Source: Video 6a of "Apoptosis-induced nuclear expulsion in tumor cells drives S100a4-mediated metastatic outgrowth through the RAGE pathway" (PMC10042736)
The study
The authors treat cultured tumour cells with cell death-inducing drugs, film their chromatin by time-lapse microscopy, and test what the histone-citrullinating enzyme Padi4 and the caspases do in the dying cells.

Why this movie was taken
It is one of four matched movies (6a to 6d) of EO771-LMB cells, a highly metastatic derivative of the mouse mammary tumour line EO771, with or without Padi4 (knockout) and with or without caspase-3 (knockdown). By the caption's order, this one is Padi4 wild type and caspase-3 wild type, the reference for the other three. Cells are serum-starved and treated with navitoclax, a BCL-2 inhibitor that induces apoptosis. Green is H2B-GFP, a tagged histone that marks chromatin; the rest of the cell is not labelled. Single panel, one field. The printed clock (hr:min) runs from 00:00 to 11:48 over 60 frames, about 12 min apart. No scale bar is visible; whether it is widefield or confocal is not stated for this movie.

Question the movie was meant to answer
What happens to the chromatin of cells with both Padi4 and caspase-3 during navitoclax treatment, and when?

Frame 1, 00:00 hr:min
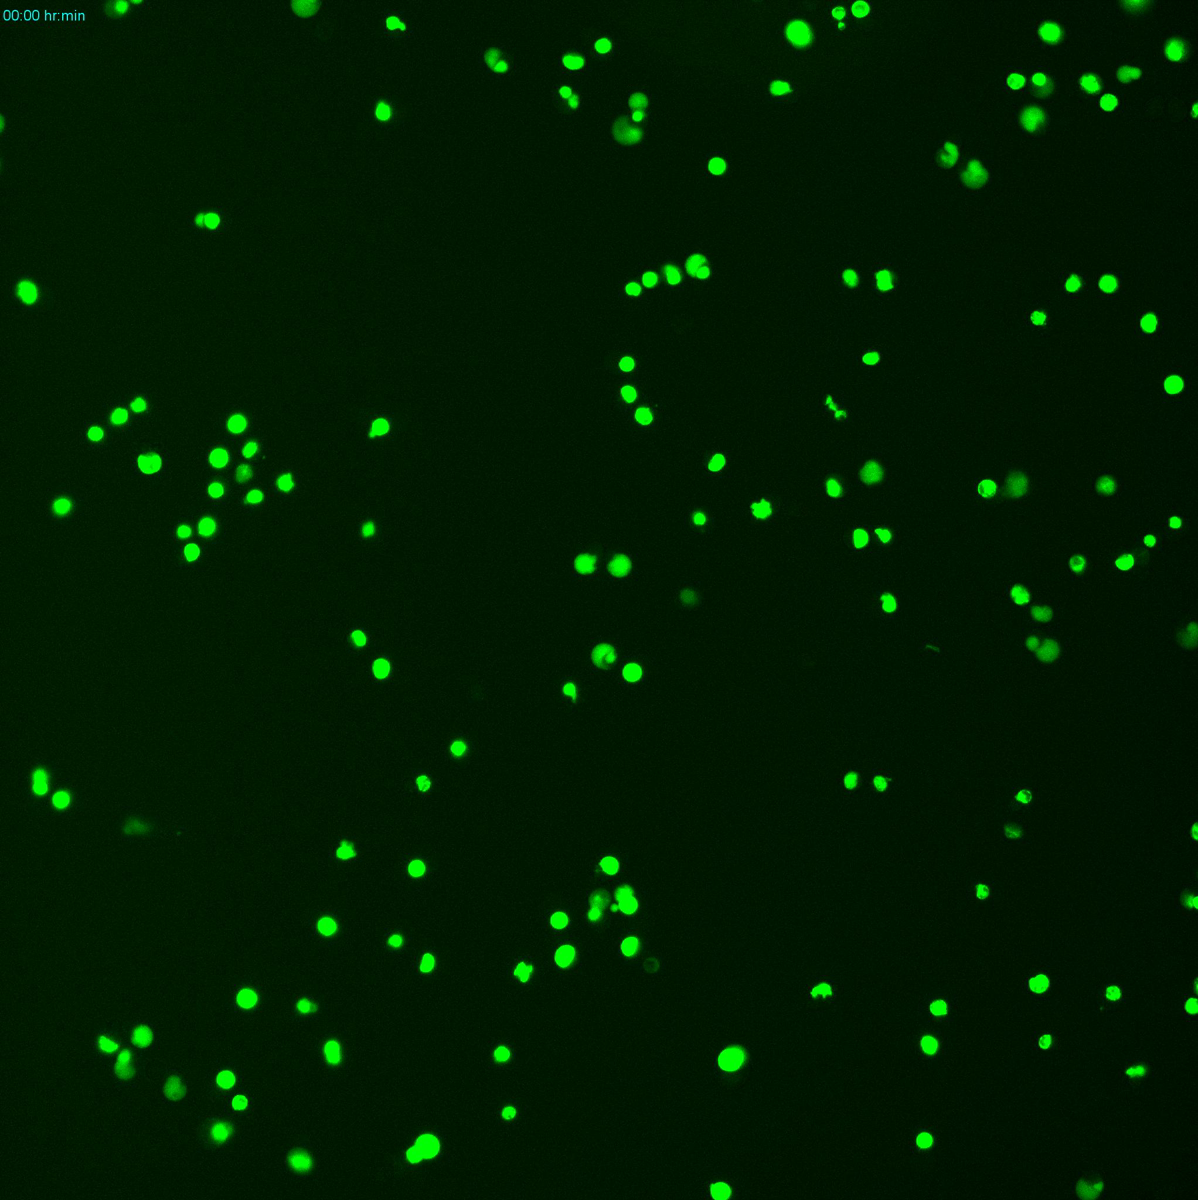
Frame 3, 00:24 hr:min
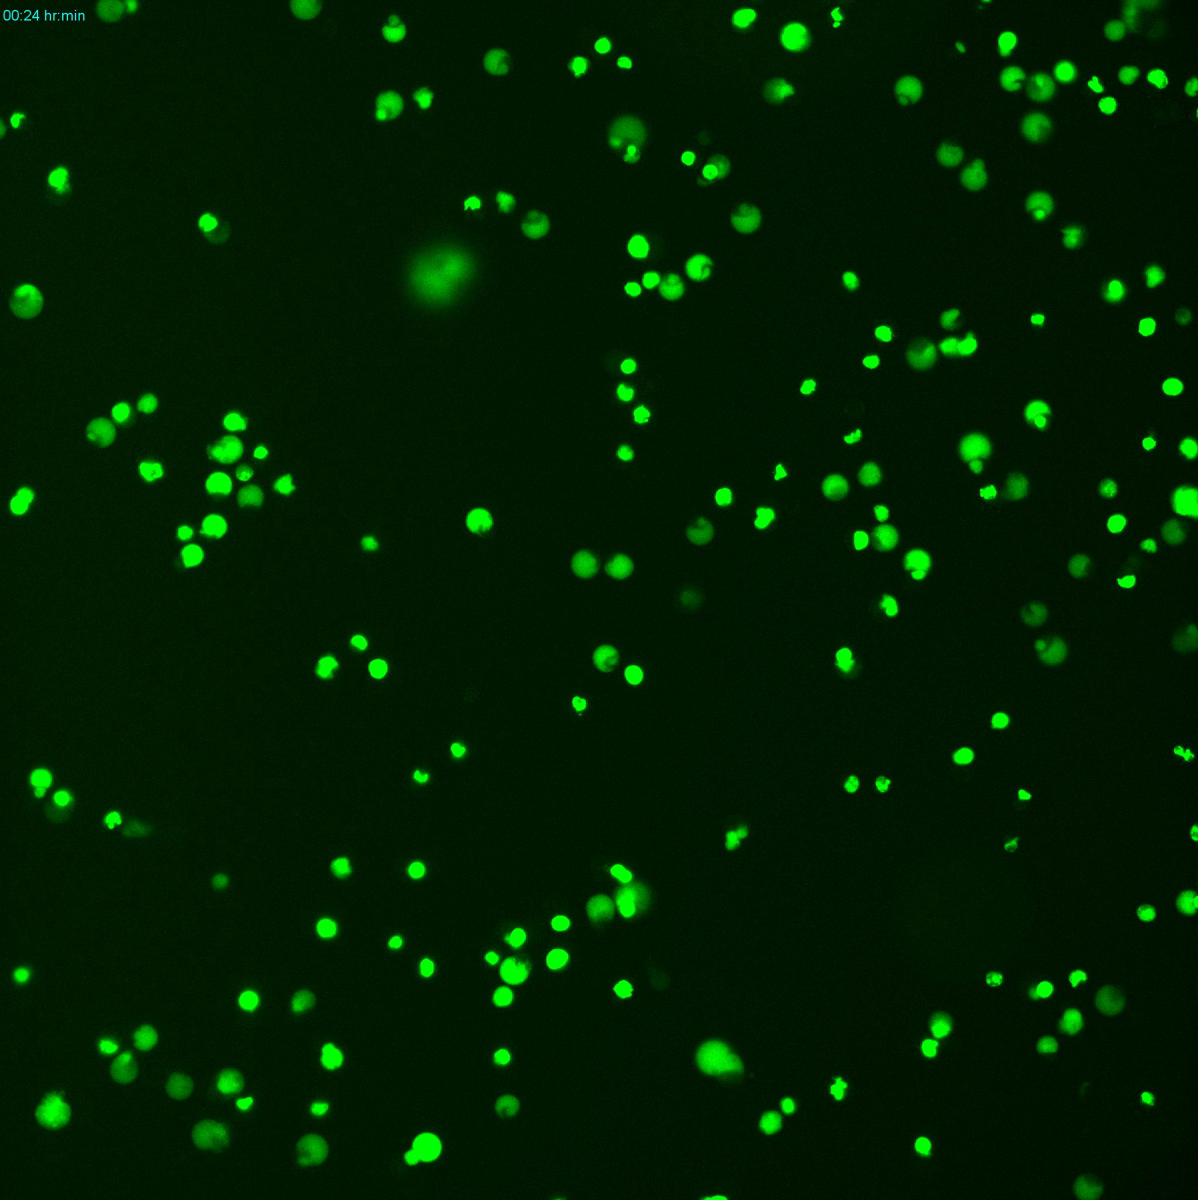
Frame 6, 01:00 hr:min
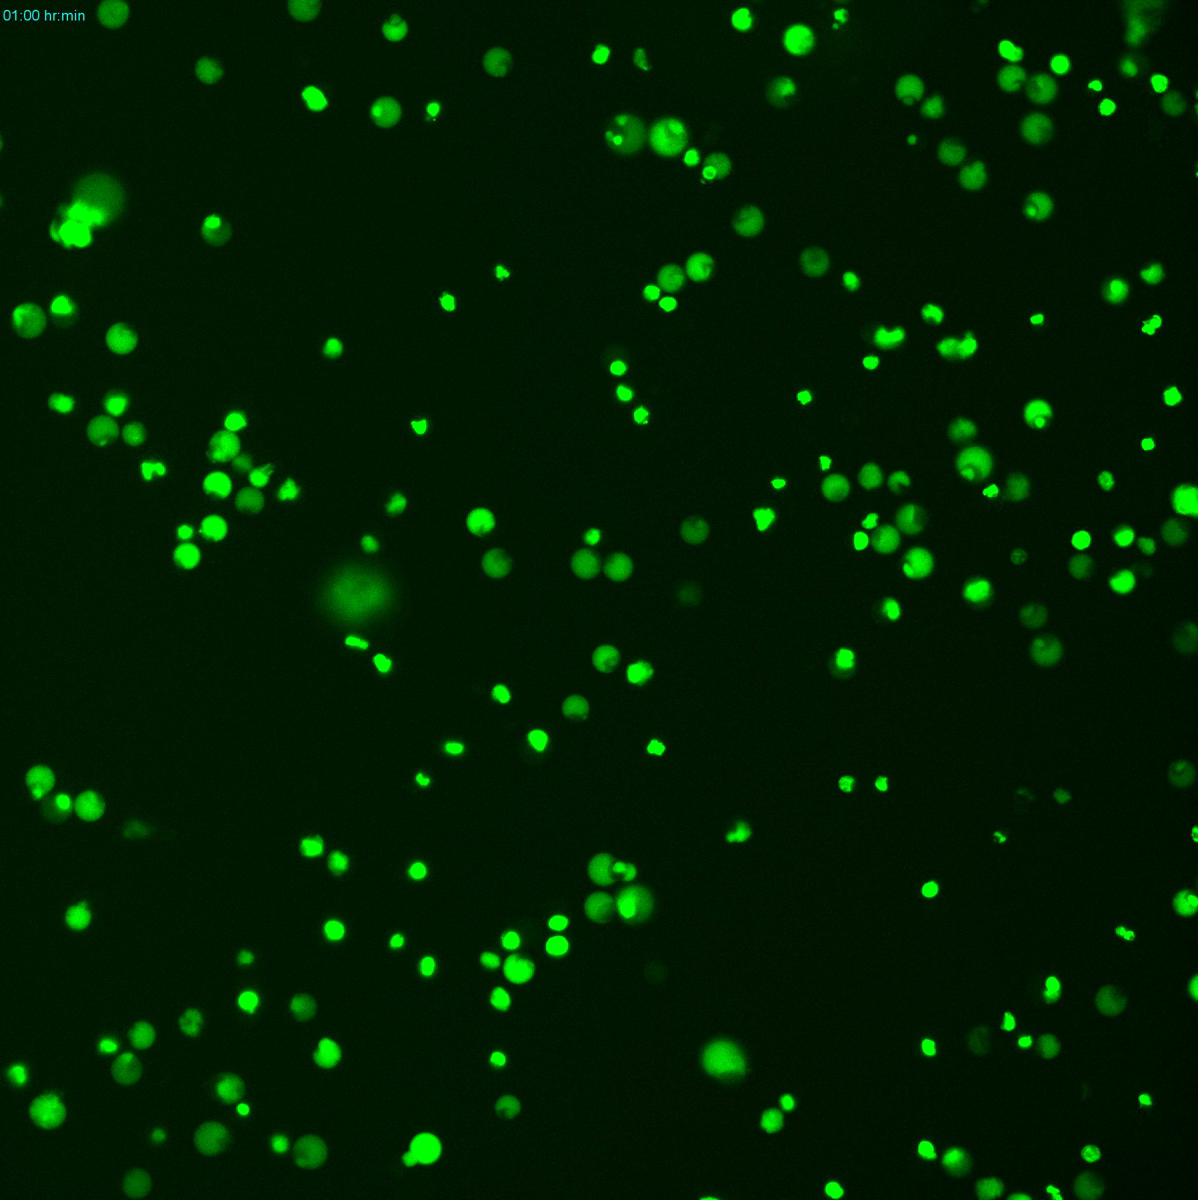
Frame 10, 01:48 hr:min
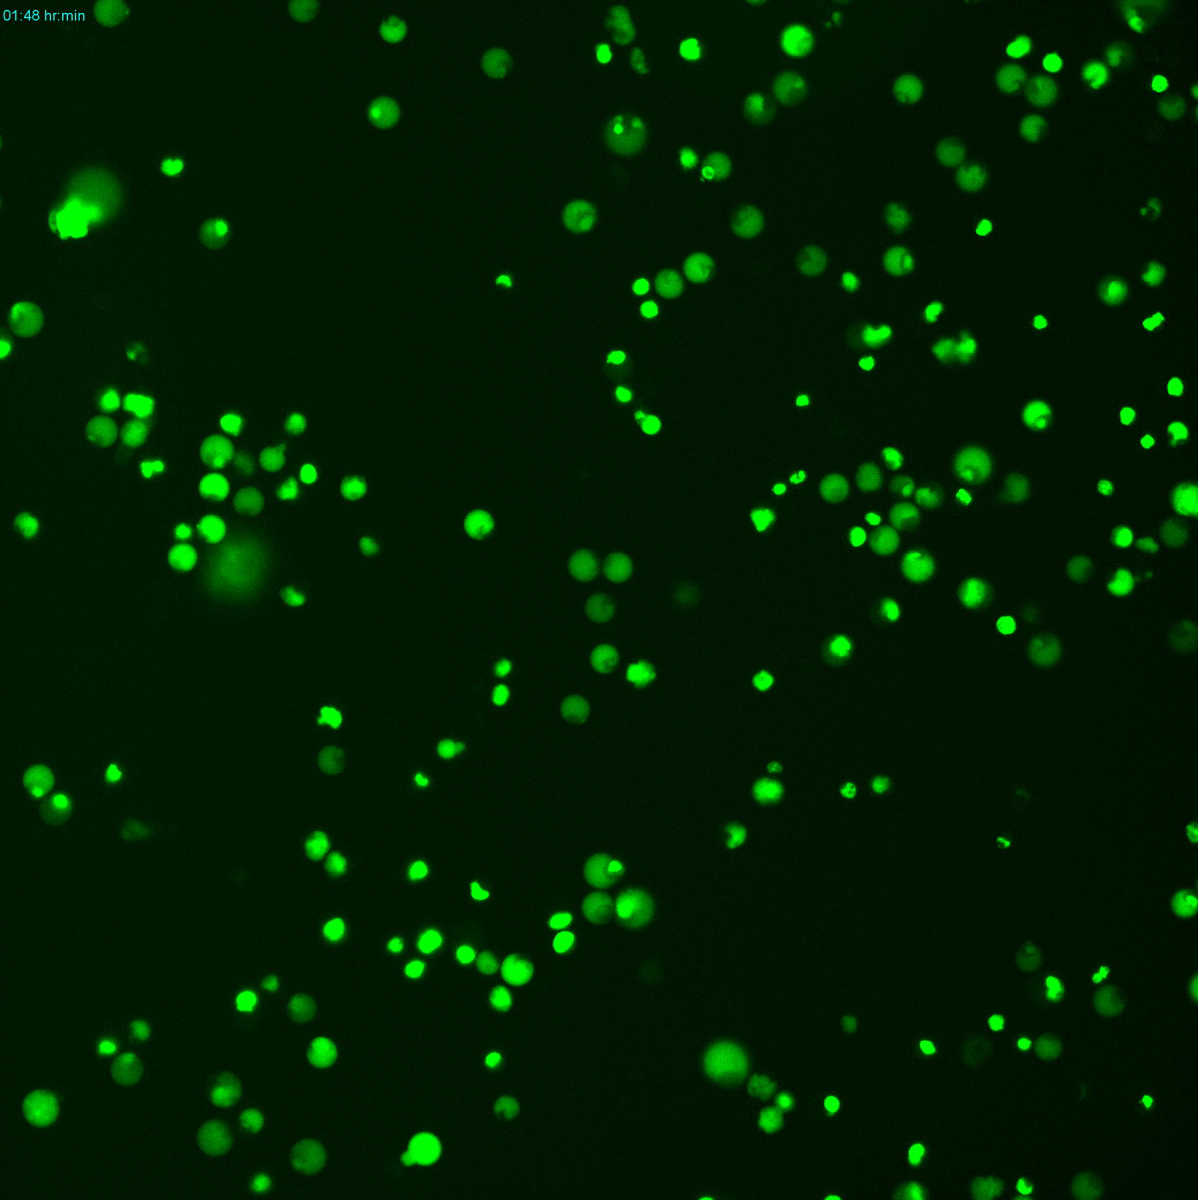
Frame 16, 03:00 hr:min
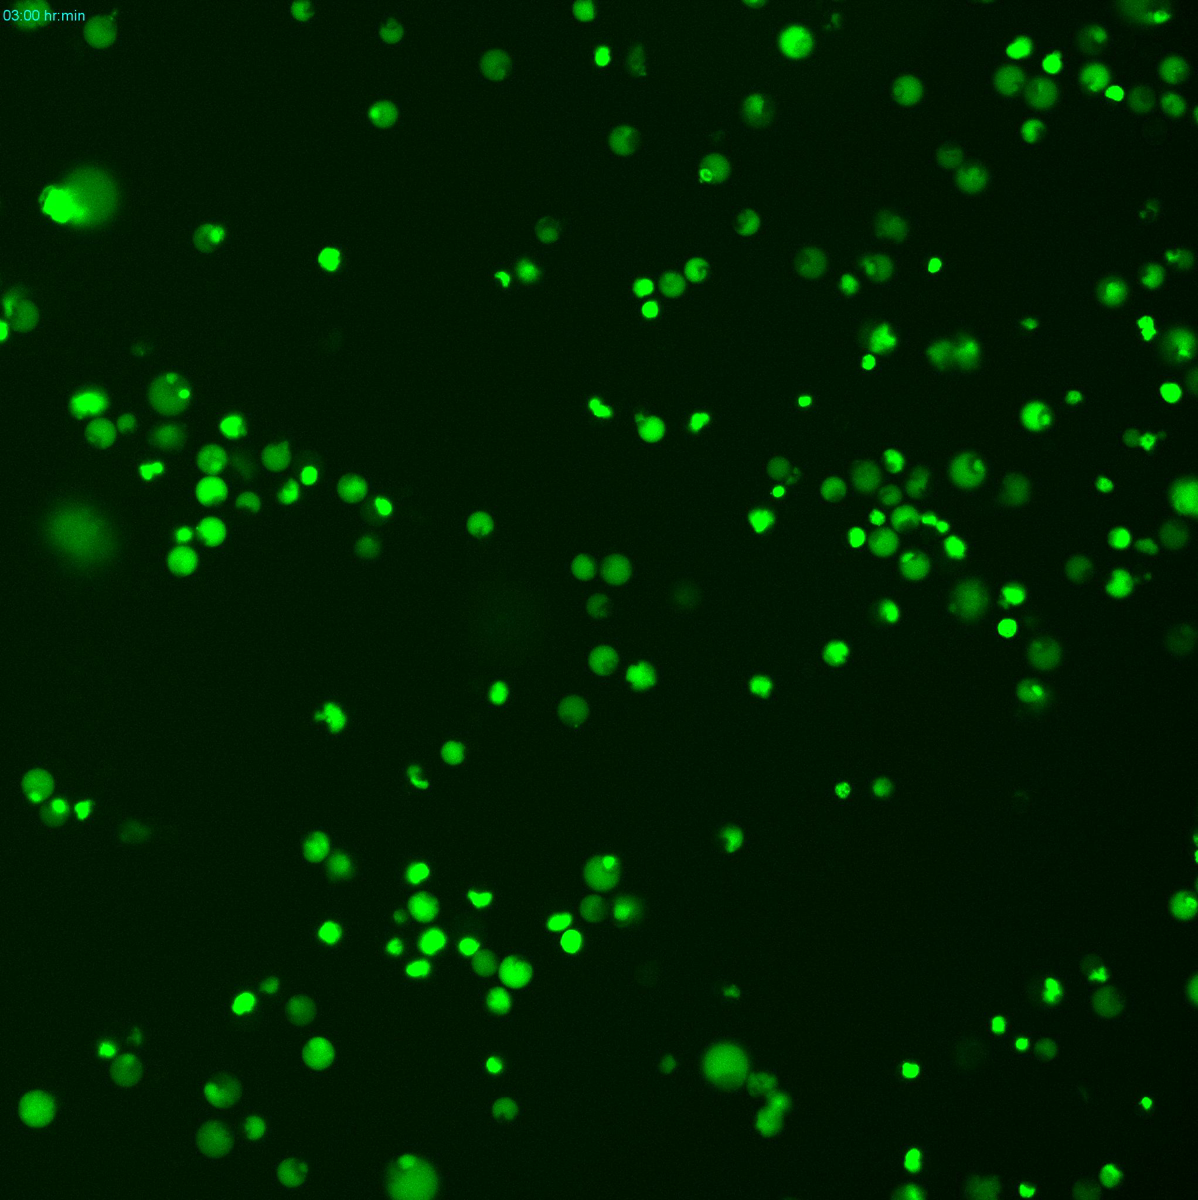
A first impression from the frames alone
Burst of chromatin opening in the first recorded interval. Seen: between 00:00 and 00:12 about six of the roughly seventeen compact nuclei around the left cluster become wide, dimmer spheres at nearly the same positions, and at least one more follows by 00:24. Touching neighbours stay compact, so a focus change alone does not explain it. The same cluster shows no comparable burst later. The notes stress asynchrony, but this start looks partly synchronous. Inference: a shared trigger near the start of filming (medium or drug addition, a calcium or temperature change, movement of the plate, first illumination) may push already condensed cells over a threshold. Alternatively, a backlog of primed cells is being exhausted, leaving refractory compact nuclei.

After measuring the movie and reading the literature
Many dying nuclei open as filming starts
In one film of drug-treated mouse tumour cells, 15 of 100 tightly packed dying nuclei swell into wide dim spheres in the first 12 minutes against 2 of 85 in the next 12 and few later; the cause is untested, and the film may simply have started in a drug-timed wave of openings.

The cause of this event could not be tested: drug timing relative to frame 1 was not found, no mock-addition or low-light movie exists, and no second movie of this condition was supplied. What follows rests on one field.

When a Padi4-competent tumour cell dies by apoptosis, its chromatin packs tightly and may then swell into a wide dim sphere. The reader saw a cluster where several nuclei swelled together at the start. That is real: about six by eye, 4 of 15 by area. It is also field-wide. By a strict criterion 15 of 100 compact nuclei open in the first 12 minutes, then 2 of 85, 3 of 81 and 2 of 83, and few later (p=0.00008 against the next three). All 30 threshold settings agree. Over three-interval windows the counts are 29/90, then 5/66, 5/79, 3/78 and 2/77, so slow openings are not being missed. Galleries show about 20 clear openings in interval 1; many later automatic events are not openings. Sharpness falls slightly in interval 1, but unchanged neighbours rule out focus as the cause.

Why then? Frame 1 already shows condensed nuclei, whereas the sister movies start with textured ones. Nuclei compact at frame 1 open 19/94, 3/70, 1/59, then rarely, although about a third of this cohort is lost by tracking. I infer that the film starts in the steep part of a drug-timed wave that uses up a ready pool. Against this, the fall is abrupt, and the paper's navitoclax curve in 4T1 rises over hours.

A handling trigger stays open: the field moves most in interval 1 and many loose cells arrive. But arrivals continue after openings stop. First light also stays open. Newly arriving objects were 10/41 open at frame 2, but most appear inside the field and may have been in the light path, so they are not a clean unexposed control. A hidden longer gap is unlikely, since arrivals are flat.

None of five other movies shows the burst. 6b-6d lack Padi4 or caspase-3; 7a's first frame is a copy of its last; 8a, wild-type 4T1, gives 1/43, a weak contrast (p=0.04).

The paper shows condensation then rapid expansion as averages and traces, not this rate; MOESM1 adds no timing. The nearest outside paper, on neutrophil chromatin swelling, already has threshold-like swelling. What is new is only the rate and its early drop in this one field. A rest period, on-stage drug addition and a mock addition would separate wave from trigger.

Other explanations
1. Handling trigger (medium or drug addition, plate movement, temperature) on already condensed cells: about 25%. For: largest displacement in interval 1 (3.0 px, then 2.1, 1.5, 1.3, 1.0) and 33-41 new objects per interval over the first six intervals, against 1-6 in 6b-6d. Against: 6b-6d also move at the start (2.4-3.8 px) without a burst, though they can hardly open; new arrivals continue at the same rate when openings have stopped; 8a receives 14 arrivals in interval 1 with 1/43 opening.
2. First light exposure: about 8%. Newly arriving objects are already 10/41 open at frame 2, against 15/143 in the field at frame 1 (p=0.036) and 24% in the field at frame 2. At first this seemed to argue against light, but 32 of 41 appear in the interior (median 153 px from the edge), so they probably sank from above, inside the light path, or moved within the field (14 objects were lost). The test is inconclusive.
3. Real gap longer than the clock: about 7%. For: 7a's misplaced first frame (matches frame 241, r=1.000). Against, for 6a: arrivals flat (41, 37, 40, 33, 34), losses lowest in interval 1 (14 vs 22, 28, 34), image correlation 0.64 vs 0.66 and 0.70.
4. Focus, exposure or segmentation: about 3%; rejected by unchanged neighbours and galleries.
5. Secondary necrosis as the mechanism of opening: not separable with H2B-GFP alone; the paper argues against it.

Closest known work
PMC10042736 (source, opened): same cells and same event, condensation then fast expansion. Left as new: opening rate per compact nucleus and its drop after the first interval, in one field.
PMC6138659 (opened, passages; nearest outside paper): single-cell NETosis with spread onset times, then passive chromatin swelling past a point of no return. Same: late, threshold-like swelling. Differs: neutrophils, PMA, no apoptosis, no burst at filming start in the passages read.
PMC12317086 (opened, passages): proteomics of expelled chromatin; no imaging kinetics in the passages read.
PMC5216131 (opened, passages): caspase-3-driven secondary necrosis with late swelling; alternative mechanism.
PMC6817590, PMC8718804, PMC4740867 (abstracts only, not opened): PAD4/calpain nuclear decondensation; blue light effects on motility; synchronous apoptosis in mito-primed cells. Leads only.

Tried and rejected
Focus/exposure as cause. Copied first frame in 6a: no; found in 7a. Local left-cluster event: field-wide. Slow openings missed later: no. Newly arriving compact nuclei bursting: no clear effect, e.g. 2/15 and 1/24 in the first two intervals for arrivals at frame 3-5 groups by a check's table (frame 3: 2/15 then 0/11; frames 4-5: 0/13 then 1/11); too few. Arrivals as an unexposed control for light: failed, most appear in the interior. Opening wave in 7a at about 1 h (8/131 vs 1/215): gallery shows mostly fragmentation, about two real openings; the same false-positive caveat applies to automatic counts in 6b-6d and 8a.

